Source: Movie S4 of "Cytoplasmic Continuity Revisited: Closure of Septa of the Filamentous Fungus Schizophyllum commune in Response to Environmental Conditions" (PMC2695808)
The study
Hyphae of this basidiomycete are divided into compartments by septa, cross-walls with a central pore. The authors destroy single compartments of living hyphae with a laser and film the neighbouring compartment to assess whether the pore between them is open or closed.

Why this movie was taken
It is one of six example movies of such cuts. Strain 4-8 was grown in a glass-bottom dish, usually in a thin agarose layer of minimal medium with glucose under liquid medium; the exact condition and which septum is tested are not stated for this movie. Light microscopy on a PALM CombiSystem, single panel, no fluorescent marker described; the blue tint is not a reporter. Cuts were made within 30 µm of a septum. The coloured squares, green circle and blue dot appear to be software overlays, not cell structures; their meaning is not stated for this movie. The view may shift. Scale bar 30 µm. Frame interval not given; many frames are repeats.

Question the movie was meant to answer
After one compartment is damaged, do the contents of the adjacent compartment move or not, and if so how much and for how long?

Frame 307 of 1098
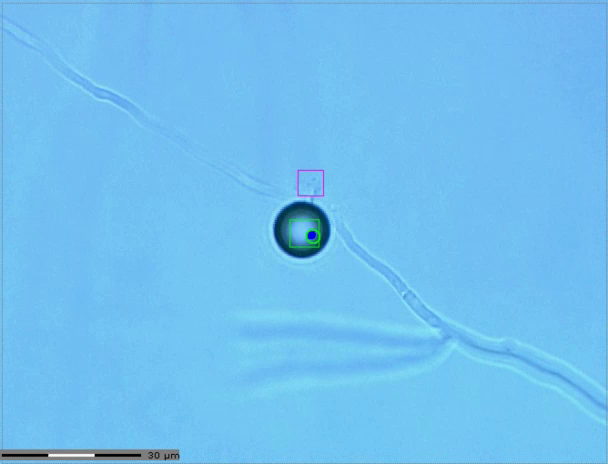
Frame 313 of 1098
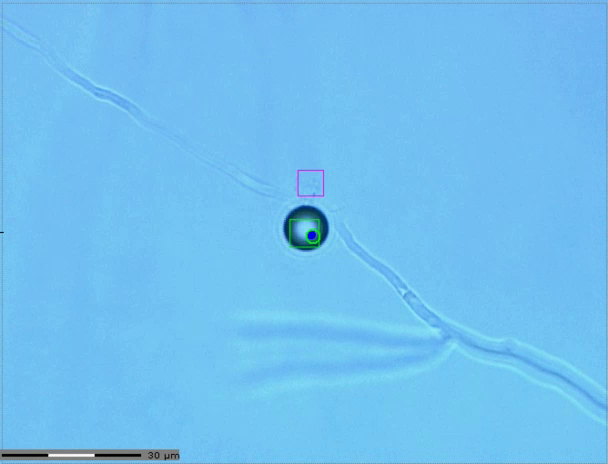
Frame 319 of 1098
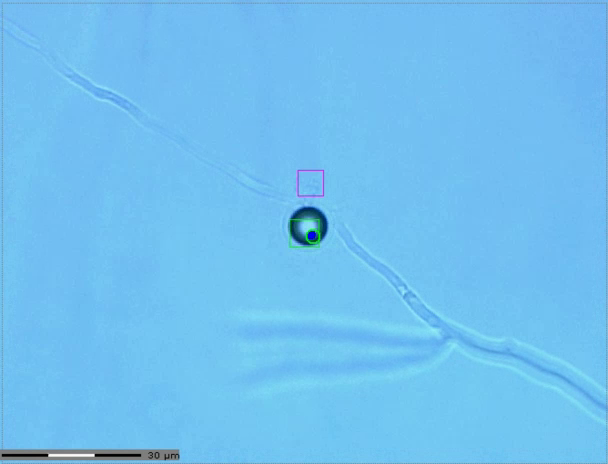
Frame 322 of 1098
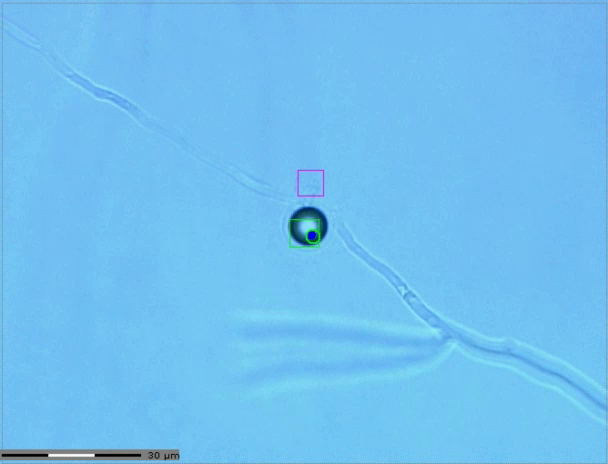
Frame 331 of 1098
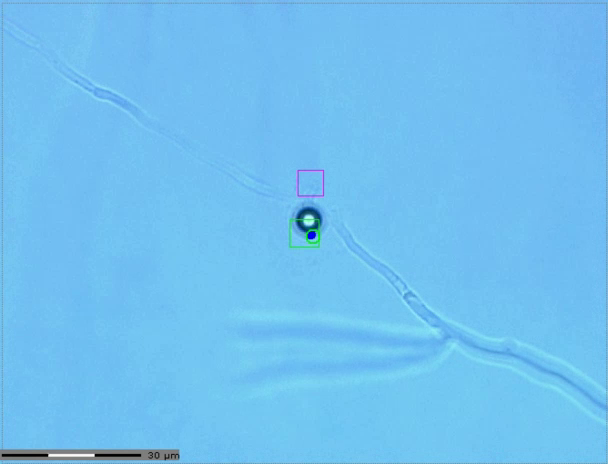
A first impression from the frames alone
Clear region grows from the septum with a sharp, lumen-spanning front, slows and stops while the neighbour stays full. Seen: the clear patch lengthens from about 1.4 µm to about 4.9 µm with ever smaller steps. It becomes bounded by a transverse edge and then holds still. The neighbour keeps its width and its septum stays bowed. Inference: fluid crossed a pore that was open at the cut and was then obstructed step by step, rather than by one all-or-nothing plug. The sharp front raises an alternative: a membrane-bound hernia or vacuole may have been squeezed through the pore and limited itself by membrane tension. A free jet of cytosol should mix into the remnants ahead of it. Recoil of the dead protoplast from the septum could also leave such a gap.

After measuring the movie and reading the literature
Clear pocket grows beside cross-wall after laser cut
After one cell of a fungal thread is burst by a laser, a clear pocket with a sharp edge grows about 3.5 micrometres from the cross-wall into the dead cell, slows and stops; a similar pocket grows in one other movie, but where its liquid comes from is not shown.

The source of the clear liquid is not established: there is no label, no true time scale and no sharp closed-septum control, and one test went against simple outflow. What follows separates what is seen from that.

Seen: when the laser bursts this compartment the dead segment narrows at once, while the neighbour keeps its width and its septum bows toward the wound, as expected of a turgid cell beside a collapsed one. In the first burst frame a bright spot appears on the wound face of the septum. It lengthens into a clear pocket ending in a dark transverse edge, in a steady view. The edge travels about 3.5 µm in shrinking steps, settles by about frame 355 at 4.6-4.8 µm from the septum, and stays to frame 461. The first reader's observation is real, except that the neighbour's contents do rearrange.

A growing pocket appears in 1 of 5 other movies, S3, the only other one labelled as closing quickly. Its front travels about 3.2 µm before fading. S2, a closed septum, shows none but is blurred on that side; S1, S5 and S6 cannot be tested.

The simplest account is the paper's own: the pore was open, a little material escaped and the leak stopped. Its text and caption call S4 'minor' spilling through a septum that closed quickly. They do not describe the pocket or its time course, and Fig. 2 shows other hyphae.

Against the reader's inference: gradual obstruction is not demonstrated, since a decaying curve fits only slightly better than an abrupt stop (0.142 vs 0.186 µm), and falling pressure, lysate drag or membrane tension would also slow a front. Nor did the neighbour visibly pay for the pocket. Patches 2.5-7.2 µm behind the septum moved at most 0.2 µm while it grew, where bulk outflow should need about 2.3 µm; deeper ones shifted 0.7-1.1 µm after the front had stopped. In S3 a neighbour vacuole lunged about 2.5 µm toward the septum as the pocket began, but retreated while the front was still advancing. Remnant displacement also fades with distance, which favours recoil, though texture there is weak.

The laser bubble shrinks over the same interval. S3's bubble has about four times the volume for similar travel, so suction is unlikely.

A membrane-bounded extrusion remains possible, since plasma-membrane balloons enter dead cells through sealed pores in Zymoseptoria; transmitted light cannot identify one here. Membrane and cytosolic labels with time stamps would decide. I rank this as a confirmed detail, in two hyphae, of a leak the authors already reported.

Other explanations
1) Membrane-bounded balloon or vacuole squeezed through the pore, about 20%. For: sharp lumen-wide edge, length stable for about 100 frames; plasma-membrane balloons in Zymoseptoria; a vacuole crosses in source Fig. 2E-H. Against: no membrane marker, no swelling or detachment; a lysate edge would look the same; same volume-balance problem. 2) Recoil or compaction of the dead protoplast with fluid entering past it, about 23%. For: the neighbour hardly moves; remnants move 1.5-2.5 µm near the septum but <=0.2 µm at 8-12 µm (one patch at 14 µm jumps 0.5 µm at 319), whereas a rigid pushed plug should move equally. Against: texture far out is weak and perhaps static wall; a faint diffuse streak suggests movement; no gap at S2's closed septum (weak control). 3) Suction from the shrinking laser bubble, about 5%. For: its shrinkage overlaps the front's slowing in both movies (11.7 to <1 µm over 307-345; S3 19.2 to 0.7 µm by 489; different thresholds). Against: S3's bubble has about 4 times the volume for similar travel (3.2 vs 3.5 µm); the cut end is open to medium; S2 had a large bubble and no gap. 4) Drift, focus or splice artefact, <2%: view stationary, front moves over distinct frames.

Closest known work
PMC2695808 (opened; source): same movie, states an open pore closing quickly with minor spilling. PMC5656841 (opened at passages; nearest independent work): laser-ruptured Zymoseptoria tritici; the septum bends to the dead cell and occasionally a plasma-membrane 'balloon' extrudes through the sealed pore within seconds. Same geometry and bowing; differs as an ascomycete with Woronin bodies and labelled membrane, and no lumen-wide clear pocket in what I read. PMC10023807 (opened at passages): Aspergillus oryzae, plugging scored as protection from cytoplasmic loss; no front kinetics seen. PMC5519613: abstract only. LEFT AS NEW: only the measured pocket and its front in S. commune (2 movies), and the mismatch with neighbour displacement in S4.

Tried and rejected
Drift (rejected); repeated frames (present, but the front moves over distinct frames). Bubble suction: timing fits, size scaling and S2 argue against. Exponential vs abrupt stop: undecided. Remnant movement beyond 8 µm: texture too weak, static subtraction did not settle it. Front measurement in S5 and S6: unusable. Search for protoplasmic gelation: nothing relevant. No analysis calls remained for a further test.

